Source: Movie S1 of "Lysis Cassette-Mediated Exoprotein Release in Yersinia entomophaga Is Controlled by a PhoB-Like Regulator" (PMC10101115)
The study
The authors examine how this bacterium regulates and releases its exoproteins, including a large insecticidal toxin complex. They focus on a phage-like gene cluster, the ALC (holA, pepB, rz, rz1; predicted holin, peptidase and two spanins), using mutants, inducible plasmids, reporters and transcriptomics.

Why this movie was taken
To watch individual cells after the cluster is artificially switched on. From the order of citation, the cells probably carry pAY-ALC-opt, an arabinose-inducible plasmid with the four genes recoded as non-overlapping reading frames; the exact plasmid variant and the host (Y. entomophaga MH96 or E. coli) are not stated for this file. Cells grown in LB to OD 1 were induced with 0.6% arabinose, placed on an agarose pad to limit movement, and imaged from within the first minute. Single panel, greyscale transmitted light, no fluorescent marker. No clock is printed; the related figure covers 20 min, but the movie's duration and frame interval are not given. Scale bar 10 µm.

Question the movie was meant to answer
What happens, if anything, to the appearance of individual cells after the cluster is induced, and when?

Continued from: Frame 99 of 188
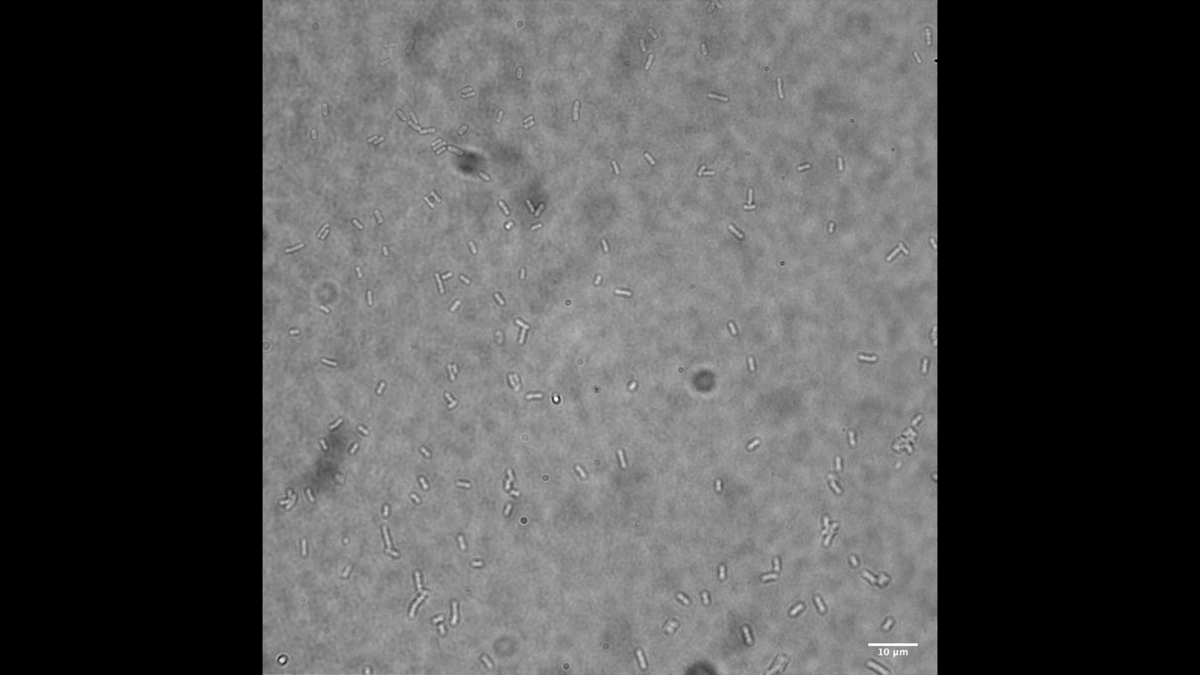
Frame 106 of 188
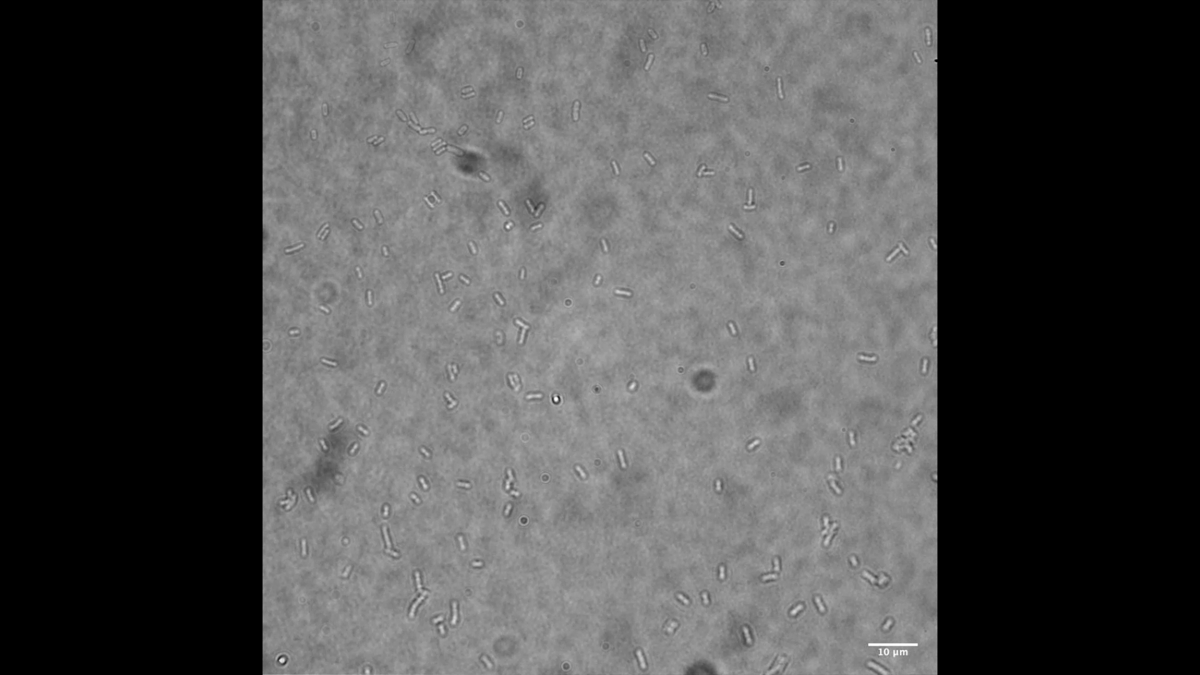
A third bacterium starts to fail in this interval: a rod lying between a stack of side-by-side rods and the compact dark spot turns paler over the last two or three frames while its width has barely changed. Contents seem to leave, or to thin out, before the wall gives way, which fits HolA acting on the inner membrane ahead of PepB on the peptidoglycan. The change is still small, so it could yet stop. The stacked rods that touch it stay sharp, so damage remains confined to scattered single cells.

The pale ghost beside the T-shaped pair and the one among the rods around the diffuse dark patch both persist at about the same size and contrast. Their remaining envelopes hold together, and neither cell is recovering its rod shape. The other intact rods keep their outlines and do not measurably lengthen.

Under the assumed 20 min spacing, this is only about 45 s, ending just past eleven minutes. Most cells may still be accumulating HolA and PepB below a damaging level, or may express too little to be harmed, and unlabelled contrast cannot separate these.

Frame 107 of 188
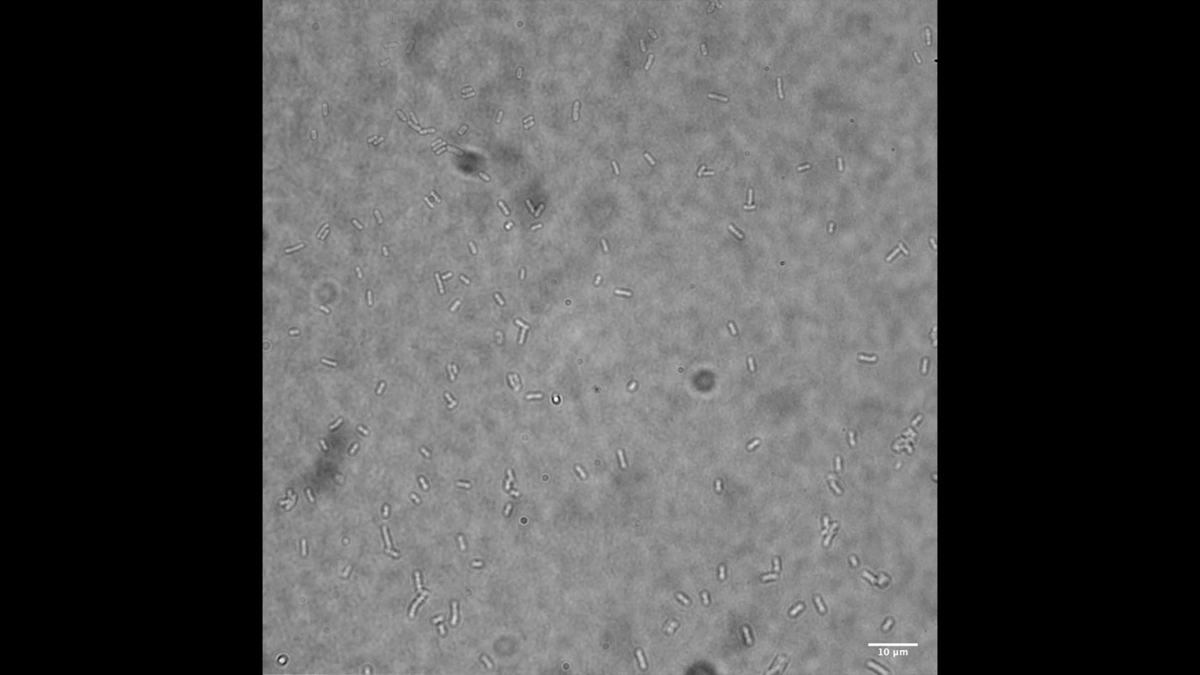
No new bacterium starts to fail over this single frame, which is about six seconds if the movie evenly covers 20 min. The rod beside the compact dark spot stays pale, perhaps slightly more so, while still rod-shaped, so its loss of density goes on ahead of any clear loss of wall shape. The rods in T-, V- and L-shaped pairs, the isolated rods and the other clumped cells keep their outline, length and contrast, and both pale ghosts persist at the same faint contrast.

Visible damage therefore remains limited to a few cells, and this step is too short to say whether failures are becoming more frequent. The intact rods are stable from one frame to the next, so later fading should stand out as a real change in the cell. HolA and PepB may still be accumulating in them, but nothing in these frames reports their levels.

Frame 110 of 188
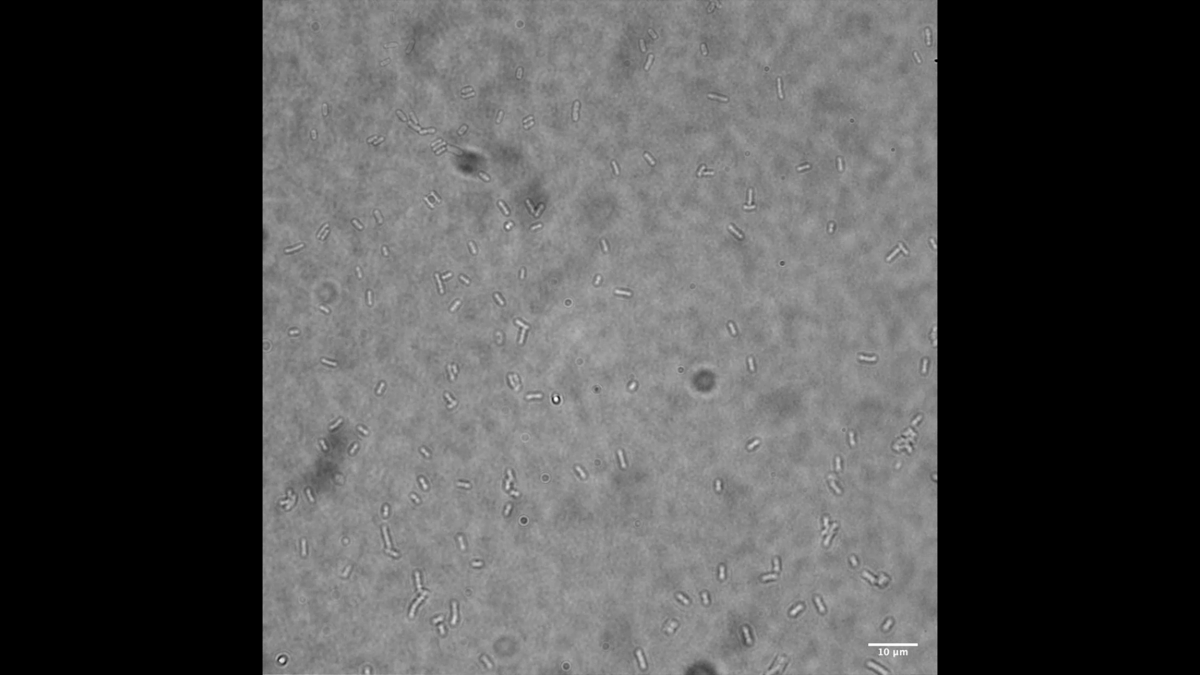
The rod beside the compact dark spot goes on failing slowly over these three frames, roughly 20 s if the recording evenly covers 20 min. It is now clearly paler than before its change began, yet its outline is still close to a rod, whereas the stacked rods touching it remain sharp. This slow leak or thinning of the cytoplasm before the wall yields again fits HolA acting first and PepB following, though neither is visible.

The isolated cells and the T- and V-shaped pairs in the sparser part of the field show no clear loss of shape or contents. The pale ghosts beside the T-shaped pair and near the diffuse dark patch stay as they were, neither dispersing nor recovering.

The interval is too short to show whether failures are speeding up. It fits independent losses, with most cells either still below a damaging level of HolA and PepB or expressing too little to be harmed; nothing here favours one over the other.

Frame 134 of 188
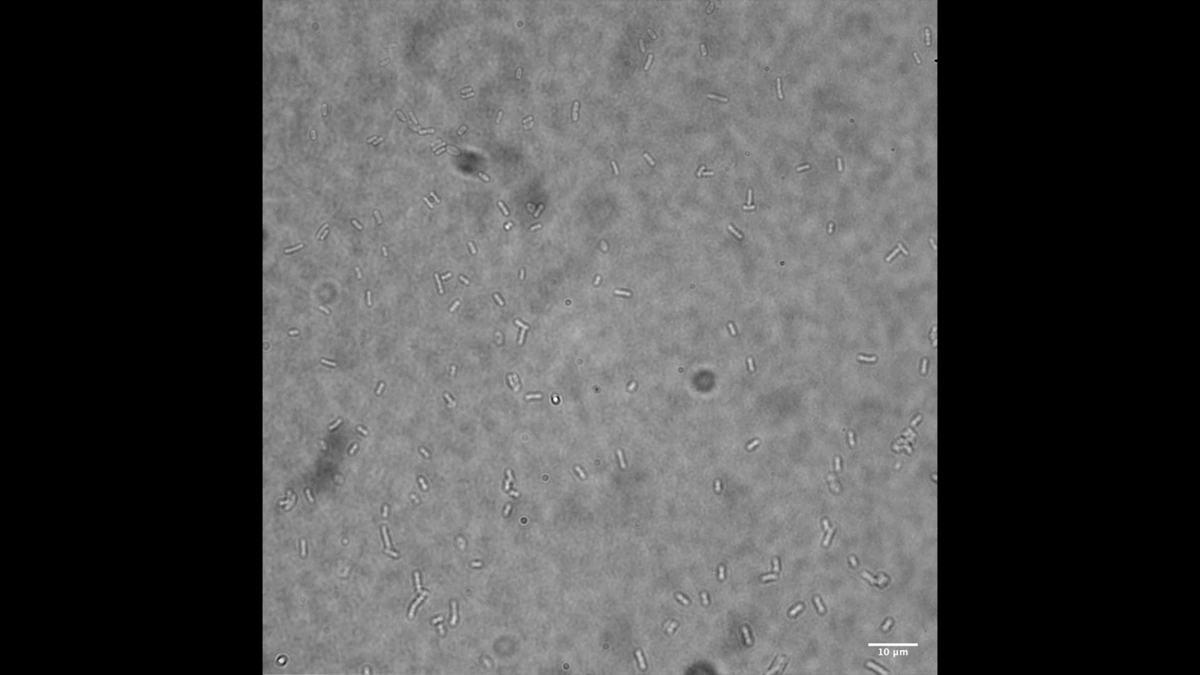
The bacteria are now failing much more often: about fifteen lose their contents or shape over this interval, against only three before it. An isolated rod away from the T-shaped pair becomes a pale oval, as does one near the diffuse dark patch, the rod beside the compact dark spot swells into an oval, and one member of the V-shaped pair rounds up while its partner stays a sharp rod. Touching cells, probably sisters, therefore reach failure separately. That fits a trigger inside each cell, such as its own HolA level, rather than lysis spreading by contact.

The outcomes also differ. Many cells leave swollen ghosts, as if PepB had weakened the wall while an envelope remained. Others, including a solitary rod, one cell of a small clump and one of a close pair, vanish almost completely within a single frame, leaving at most a faint trace. Spanin disruption of the outer membrane could explain this, though detachment is possible. The rod-like remnant of the round body also fades.

The rise, at about 14 minutes under the assumed spacing, makes constant background death less likely, and my picture of rare failures no longer holds. Most rods remain intact, probably from later or weaker expression.

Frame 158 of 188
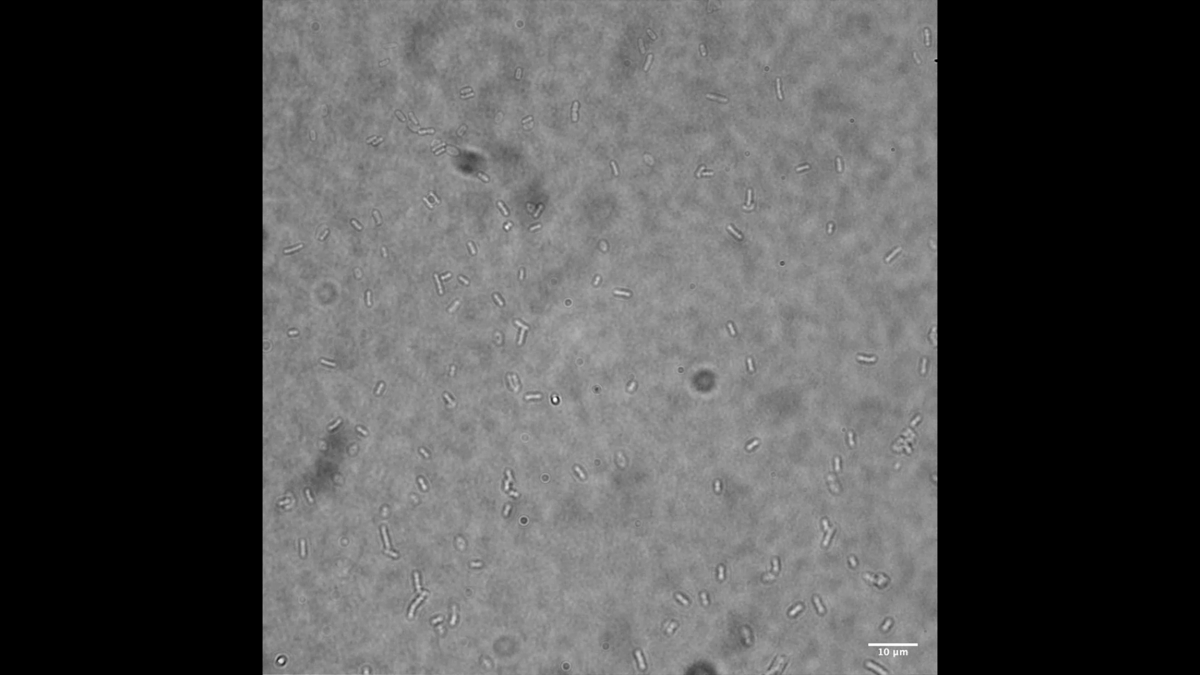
The bacteria keep lysing one at a time, and failure is now common: about twenty more lose their contents or rod shape over this interval. In the sparser region, an isolated rod becomes a pale oval early on. Later, the short arm of an L-shaped pair disappears in a single frame, and the crossbar of another T-shaped pair widens and pales only at the end. Their touching partners stay sharp, strengthening the case for a separate trigger in each cell rather than spread by contact.

The collapses differ in speed: some take one to four frames, perhaps up to 25 s under the assumed spacing, while others pale and widen over ten frames or more. A long delay followed by abrupt failure is how phage holins behave, and HolA may likewise act at a critical level and let PepB reach the wall. In *Y. entomophaga* soldier cells, however, HolA was triggered by raised pH [PMC10847048], so differing conditions inside or around cells could also set the timing. The slower cells suggest a gradual leak or wall weakening.

Most failed cells persist as swollen ghosts, up to about 1.5 times wider than the rod. Without spanins, PepB turns *Y. entomophaga* cells into such swollen spheroplasts [PMC10847048], so outer-membrane rupture may be missing or late here. A few cells vanish, either through complete disruption or by detaching. Many rods still look intact, probably from later or weaker expression.

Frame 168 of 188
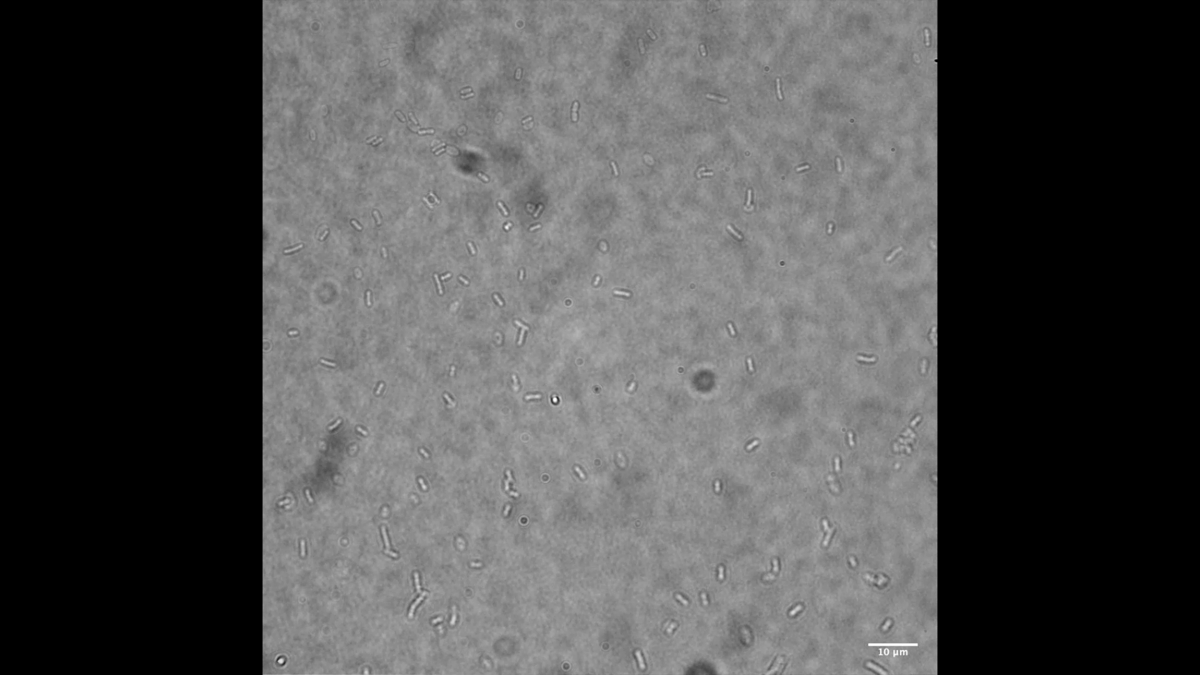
The bacteria continue to lyse independently: at least eight more lose their contents, their shape or both in only ten frames, a rate at least as high as before. Two rods in the sparse region, one of them left alone when its partner vanished, grow paler while still narrow and then begin to widen. Their cytoplasm therefore seems to thin or escape before the wall visibly gives way, as expected if HolA acts on the inner membrane and PepB then cuts the peptidoglycan. Neither action is visible here, and cryo-tomography of *Y. entomophaga* found no large holes after HolA alone [PMC10847048]. The crossbar of the T-shaped pair, already failing, becomes a rounded ghost while its partner stays sharp, and members of a tight clump lose their rod shape.

Other cells leave almost nothing. One of two side-by-side rods disappears partway through, and two solitary rods far apart are lost in the same single frame near the end. That could be full envelope disruption by the spanins, or sudden detachment from the focal plane. Ghosts remain the commoner outcome, so outer-membrane breakdown is probably often incomplete. Many rods still look intact at about 18 minutes under the assumed spacing, so expression or threshold probably differs widely between cells.

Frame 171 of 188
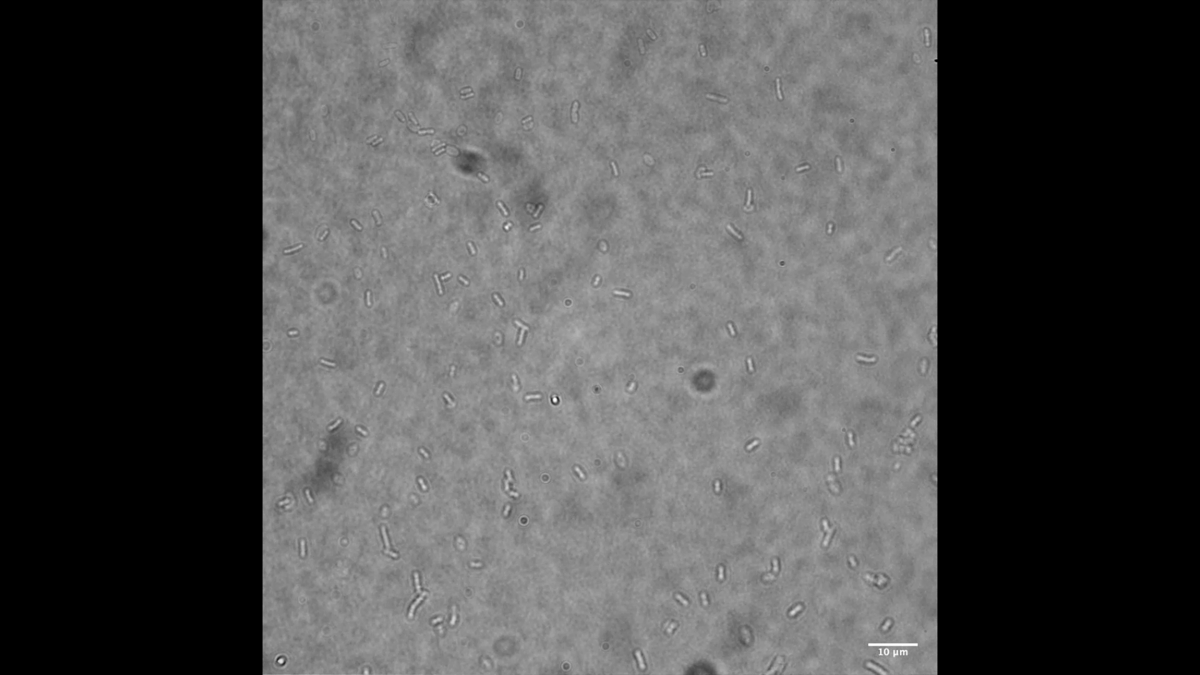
The bacteria are still lysing singly or in small local groups, with only one clear new failure in these three frames. In the compact diamond-shaped group near the compact dark spot, the ordered outline breaks up in the last frame. At least one member loses its sharp rod shape, while part of the group, including a rod-like cell, remains. Because these cells touch, the remaining one may also have shifted as its neighbour gave way, so I cannot say exactly how many lysed.

Cells already failing go further. The sparse-region rod whose partner vanished earlier keeps paling and broadening, and the tight clump continues to lose its rods. Elsewhere, most intact rods keep their contrast and the ghosts neither disperse nor recover.

About 20 s under the assumed spacing is too short to show lysis slowing. The quiet between scattered collapses fits cells reaching a HolA threshold or trigger at different times, while the lasting ghosts suggest that some envelope survives PepB and spanin action.

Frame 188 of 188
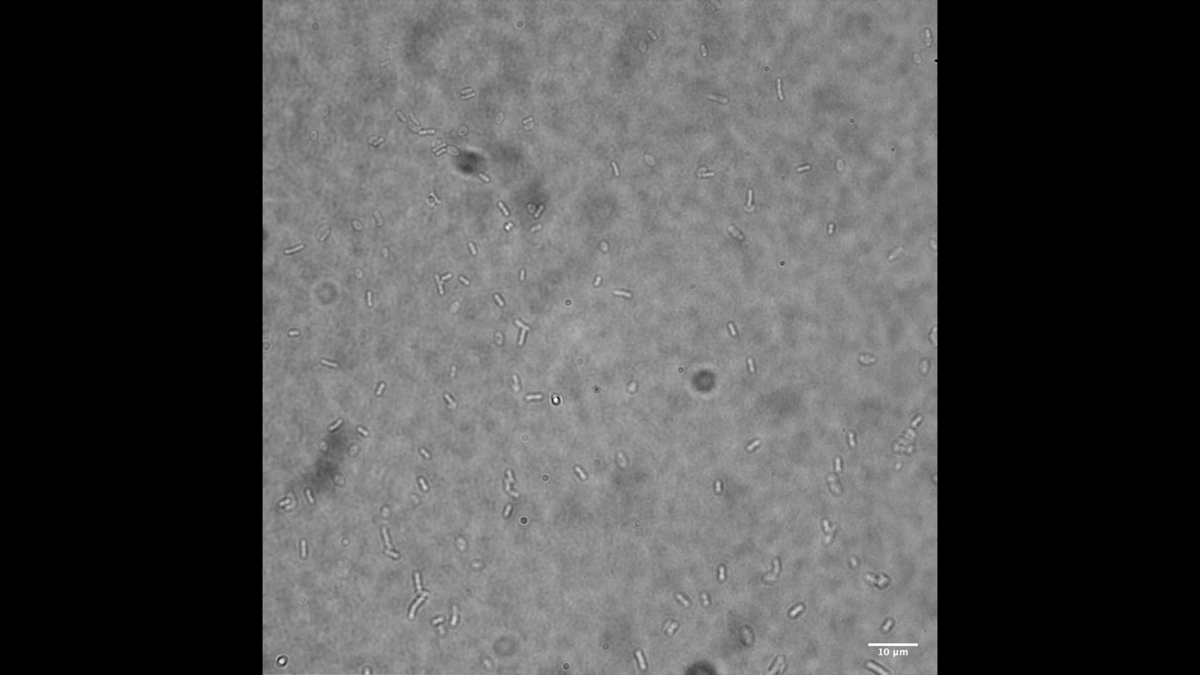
The bacteria go on lysing one by one to the end of the recording: a dozen or more lose their contents or rod shape in these 17 frames. In the sparse region, three isolated rods fail at different times. Two pale and widen in the first half, and the third swells into an irregular ghost only near the end. Some fade while still narrow before they widen, again fitting HolA acting on the inner membrane before PepB weakens the wall. Most of these changes take several frames, after which the ghost barely alters, so an envelope usually outlasts the collapse.

Two solitary rods instead vanish, each in a single frame. One leaves a faint rod-shaped trace and the other a trace that is gone a frame later, which favours rupture of the cell in place over simple detachment. In phage lambda, lysis with working spanins likewise leaves faint ghosts that keep the rod shape [PMC10865782]. The diamond-shaped group now contains a rounded body, supporting lysis there.

Many rods remain sharp, some touching ghosts, so expression or threshold probably varies between cells. The movie shows delayed, asynchronous lysis after induction, but without an uninduced or mutant control it cannot assign each step to one ALC protein.

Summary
The ALC is predicted to lyse a Gram-negative cell from inside: HolA opens or weakens the inner membrane, PepB cuts the peptidoglycan that holds the rod shape, and the spanins Rz and Rz1 disrupt the outer membrane. After arabinose, all the rods I could follow stayed intact through frame 52. The first clear failure came at about frame 64, a second by frame 98, and a third began at about frame 104. About 17 of roughly 140 rods had failed by frame 134, nearly 40 by frame 158 and about 60 by frame 188. If the movie evenly spans 20 min, which is not stated, frames 52, 64, 98, 134, 158 and 188 fall at about 5.5, 7, 10.5, 14, 17 and 20 min.

Failure took two forms. Most cells paled and swelled into an oval ghost, from about 1.4 to 1.8-2.4 µm across, over a few to ten or more frames; in several, paling clearly began before widening. About ten rods instead vanished within one frame, some leaving a faint trace. Failures were scattered, and touching cells often failed separately. This fits each cell reaching its own holin trigger, but uneven induction could also spread the timing. More than half the rods were still sharp at the end.

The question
The movie answers the question partly. What happens is clear: individual cells fade, lose rod shape and mostly become swollen ghosts, after a delay and without synchrony. Frames 1 to 52 show the delay, frames 52 to 110 isolated losses, frames 110 to 134 the rise, and frames 134 to 188 common lysis.

When it happens is known only by frame number, because no clock or interval is given. The cause is also not settled here. The delay and rising rate argue against constant background death, but there is no uninduced, empty-plasmid or gene-deletion control, and the host and plasmid variant are unstated. The paper's second movie, whose condition is also not known to me, shows rods fading too, so it is no intact control. The movie cannot show which protein performs each step.

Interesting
1. Swollen ghosts last, while other cells vanish. The first ghost persisted from about frame 65 to the end, about 13 min under the assumed spacing. In *Y. entomophaga* lacking spanins, PepB makes cells expand into spheroplasts with diluted contents [PMC10847048], and ghosts in normal cultures have been proposed as toxin assembly compartments [PMC10847046]. Here spanin action may be late or incomplete in most cells and complete in the vanishing ones. Both outcomes are clear; the cause is uncertain, and some vanished cells may have detached. Membrane and periplasmic dyes, with spanin mutants, would test it.

2. Timing varies between touching cells, probably sisters. One member of the V-shaped pair had rounded by frame 121, yet its partner was still sharp at frame 188. At 0.5% arabinose, *E. coli* can induce rapidly and homogeneously [PMC3935871], so uneven sugar uptake may not be the whole cause if the host behaves similarly. Plasmid or HolA differences, or the raised-pH trigger reported for HolA [PMC10847048], are alternatives. I am confident in the divergence, not the kinship. Lineage tracking with an ALC reporter would show whether expression predicts lysis time.

3. Intact rods barely lengthened, by a median of about 3% over the movie. The ALC may stop growth before lysis, for instance through small inner-membrane leaks, but pad transfer, entry into stationary phase or a shorter movie could do the same. My confidence is low. A voltage-sensitive dye and length tracking, against an empty plasmid with a known frame interval, would separate these.

